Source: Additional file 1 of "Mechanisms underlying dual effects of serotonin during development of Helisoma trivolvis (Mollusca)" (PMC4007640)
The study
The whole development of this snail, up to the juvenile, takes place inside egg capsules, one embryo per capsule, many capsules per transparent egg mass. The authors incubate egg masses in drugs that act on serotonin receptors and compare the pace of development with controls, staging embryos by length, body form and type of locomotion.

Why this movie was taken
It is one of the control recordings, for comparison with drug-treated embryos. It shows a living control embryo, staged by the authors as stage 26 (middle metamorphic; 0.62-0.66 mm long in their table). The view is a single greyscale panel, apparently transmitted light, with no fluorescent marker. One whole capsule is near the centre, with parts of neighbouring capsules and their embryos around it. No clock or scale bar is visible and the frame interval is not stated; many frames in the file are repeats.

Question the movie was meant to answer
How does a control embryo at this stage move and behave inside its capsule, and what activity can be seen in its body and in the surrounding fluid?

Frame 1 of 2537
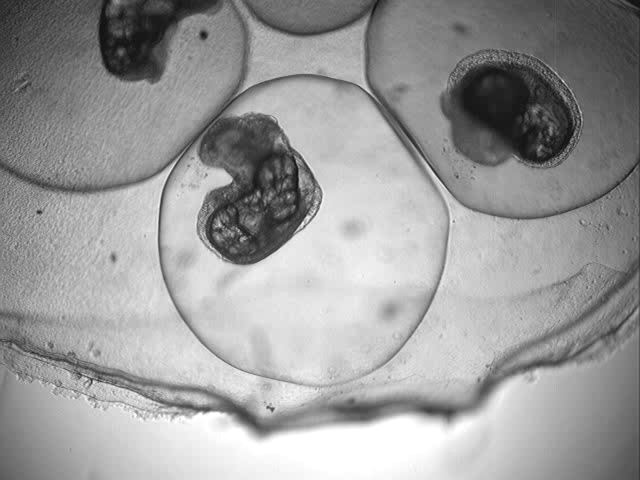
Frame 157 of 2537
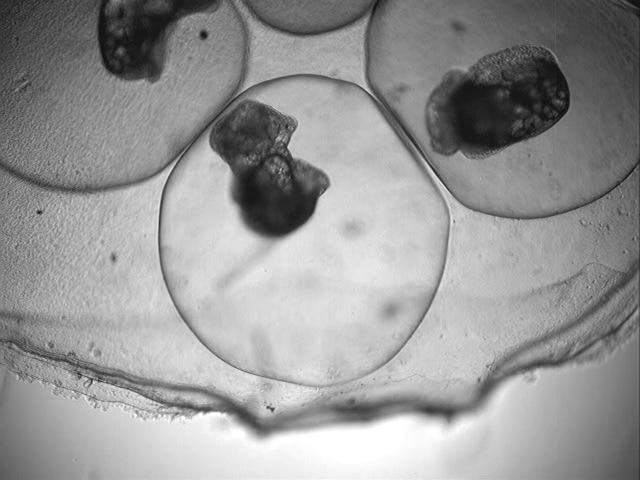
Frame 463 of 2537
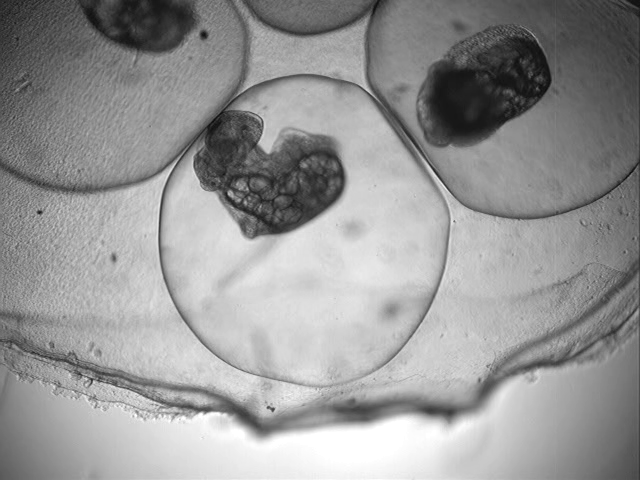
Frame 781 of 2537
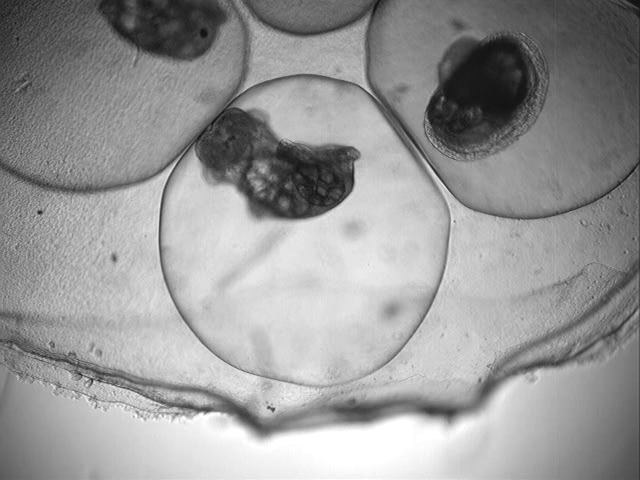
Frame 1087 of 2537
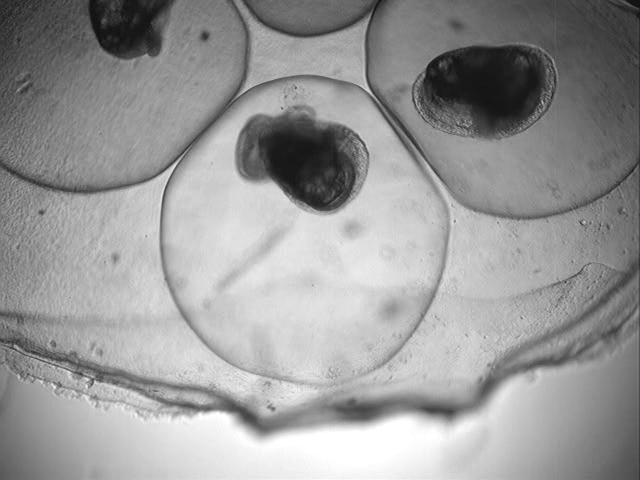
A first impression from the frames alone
The capsule current stays fixed to the embryo's body and reverses when the embryo turns over. Fine specks run from the notch side, round the visceral mass, to the back. They continue while the body is nearly still, and the sense flips as the notch changes sides (near 150, 1570 and 2140 in the notes). Convection or settling should not follow the body axis. A ciliated field on the embryo that keeps beating through pauses would, so a late embryo resting at the wall may still ventilate and mix its capsule as a stationary pump. Early Helisoma embryos are known to stir their fluid with cilia; a body-fixed asymmetric pump persisting at stage 26 is the part worth following. Cilia are not resolved here.

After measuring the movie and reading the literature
Attached snail embryo stirs its own egg fluid
One snail embryo stuck to the wall of its egg kept the surrounding fluid turning while its body was almost still, and the fluid usually turned the other way after the embryo rolled to face the other side; the paper's own caption already says that surface cilia mix this fluid.

Not tested, and so first: no beating cilium is resolved, no ciliary block or oxygen measurement exists, depth is unknown, and all of the main result comes from one embryo.

That embryo is fastened by its head end to the capsule wall and spends long spells hardly moving. Small specks in the fluid nevertheless travel steadily in arcs round its body. Automatic linking gave 1841 straight tracks in real frame order against 336 in shuffled order, with 580 inside the capsule and 21 in the gel below. The arcs are also plain to the eye.

The direction follows the side the embryo faces. With the notch on the right of the image the fluid runs clockwise (81 of 91 tracks at 240-1030, 43 of 49 at 1270-1510, 13 of 15 at 2060-2110). With the notch on the left it mostly runs the other way (2 of 3, 12 of 17, 19 of 28). The median sign is as predicted in 6 of 6 clear bouts, and 170 of 203 tracks agree. Against this, about 1660-1760 the notch still looks left while flow is near zero or weakly clockwise; counting it gives 6 of 7. Notch side was judged by eye and not blind. An automatic measure agrees in 80% of frames, and its flips come about 50 frames before the flow reverses in three of four cases, which I cannot fully explain.

The fast flow does not need body movement: at 260-400 the body moved 0.33 px per interval and the fluid 6.4; at 2440-2500, 0.36 against 6.3. In other still spells, with the embryo tilted or end-on, flow in this view was weak. End-on, specks rise along both walls (13/13 and 6/6), but a matching central downflow was not shown.

Convection cannot follow posture, and left-over motion should die quickly in so small a chamber (inference). Cilia are the likely driver. In the other control movie one free embryo, notch on the same side, turns anticlockwise, opposite to the fluid round the attached one, as a reaction should. In the 5-CT movie both capsules show circulation, but only one of two fits the notch rule.

The central idea is not new. The authors' caption to this movie reports 'mixing of capsular fluid by surface cilia', and their Discussion links rotation to mixing and oxygen delivery; Figure 1 shows the ciliary fields. What I did not find there is the direction and its reversal. These follow almost directly from cilia fixed to a turning body, so they add a measurement more than a discovery.

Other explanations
1. Thermal convection, settling or stage drift (about 1%). For: none found. Against: the sense reverses several times in a capsule that stays put; 21 gel tracks against 580 inside.

2. Flow left over from body movement (about 2%). For: the embryo moves at each reversal, and flow lags the automated notch flip. Against: in a chamber of order 1.5 mm motion should die within about a second (established physics; scale inferred from embryo length), yet flow persists through long still spells. The frame rate is unknown.

3. Pumping by muscle, heart or breathing-pore movements (about 5%). For: the caption lists heartbeat and muscle contractions. Against: flow is steady and one-way within bouts and only weakly related to body speed (flawed mask). Small contractions are not excluded.

4. Tracking or compression artefact (about 2%). For: the shuffled control gives 336 tracks and wall counts are mixed. Against: arcs are visible directly and change sign in an organised way.

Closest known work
PMC4007640 (opened), the nearest: same embryo and movie, same cause (surface cilia mix capsular fluid). Left as new: the direction, its tie to the side the embryo faces, and its reversal, measured in one embryo.

PMC11942300 (opened by keyword), Lymnaea: veliger rotation in the capsule measured and linked to oxygen and nutrient exchange. Differs: earlier, freely rotating stage; no fluid tracking in the passages seen.

PMC12854670 (not opened; search abstract only): ciliates that swim or attach and make feeding currents. Same: attached cilia pump instead of swim. Differs: single cells, not in a capsule.

Helisoma rotation and hypoxia papers (refs 27-29 of the source) are known only through the source's citations; searches did not return them.

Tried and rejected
- First body masks and capsule centre were wrong. A check gave a negative notch correlation (r = -0.27, sign agreement 0/17) and was replaced by a check after the mask was seen to cut off the head. This was a correction made after seeing the result.
- Speed against distance from the body was not a clean decay.
- S4 upper-capsule grains form a churning cloud: the cloud drifted right along the bottom while grain tracks were mostly clockwise; the predicted sense was anticlockwise. The notch there is bordered by tentacle and mantle edge, so I treat it as an unclear test, not a pass.
- S4 lower capsule also changed sense during the movie (anticlockwise to about 420, then mostly clockwise); notch side was judged only for 420-640 and after 1050.
- S2 fluid is too bright for reliable speck streaks.
- A drifting oval body in the main capsule (from about 1141) was not pursued.

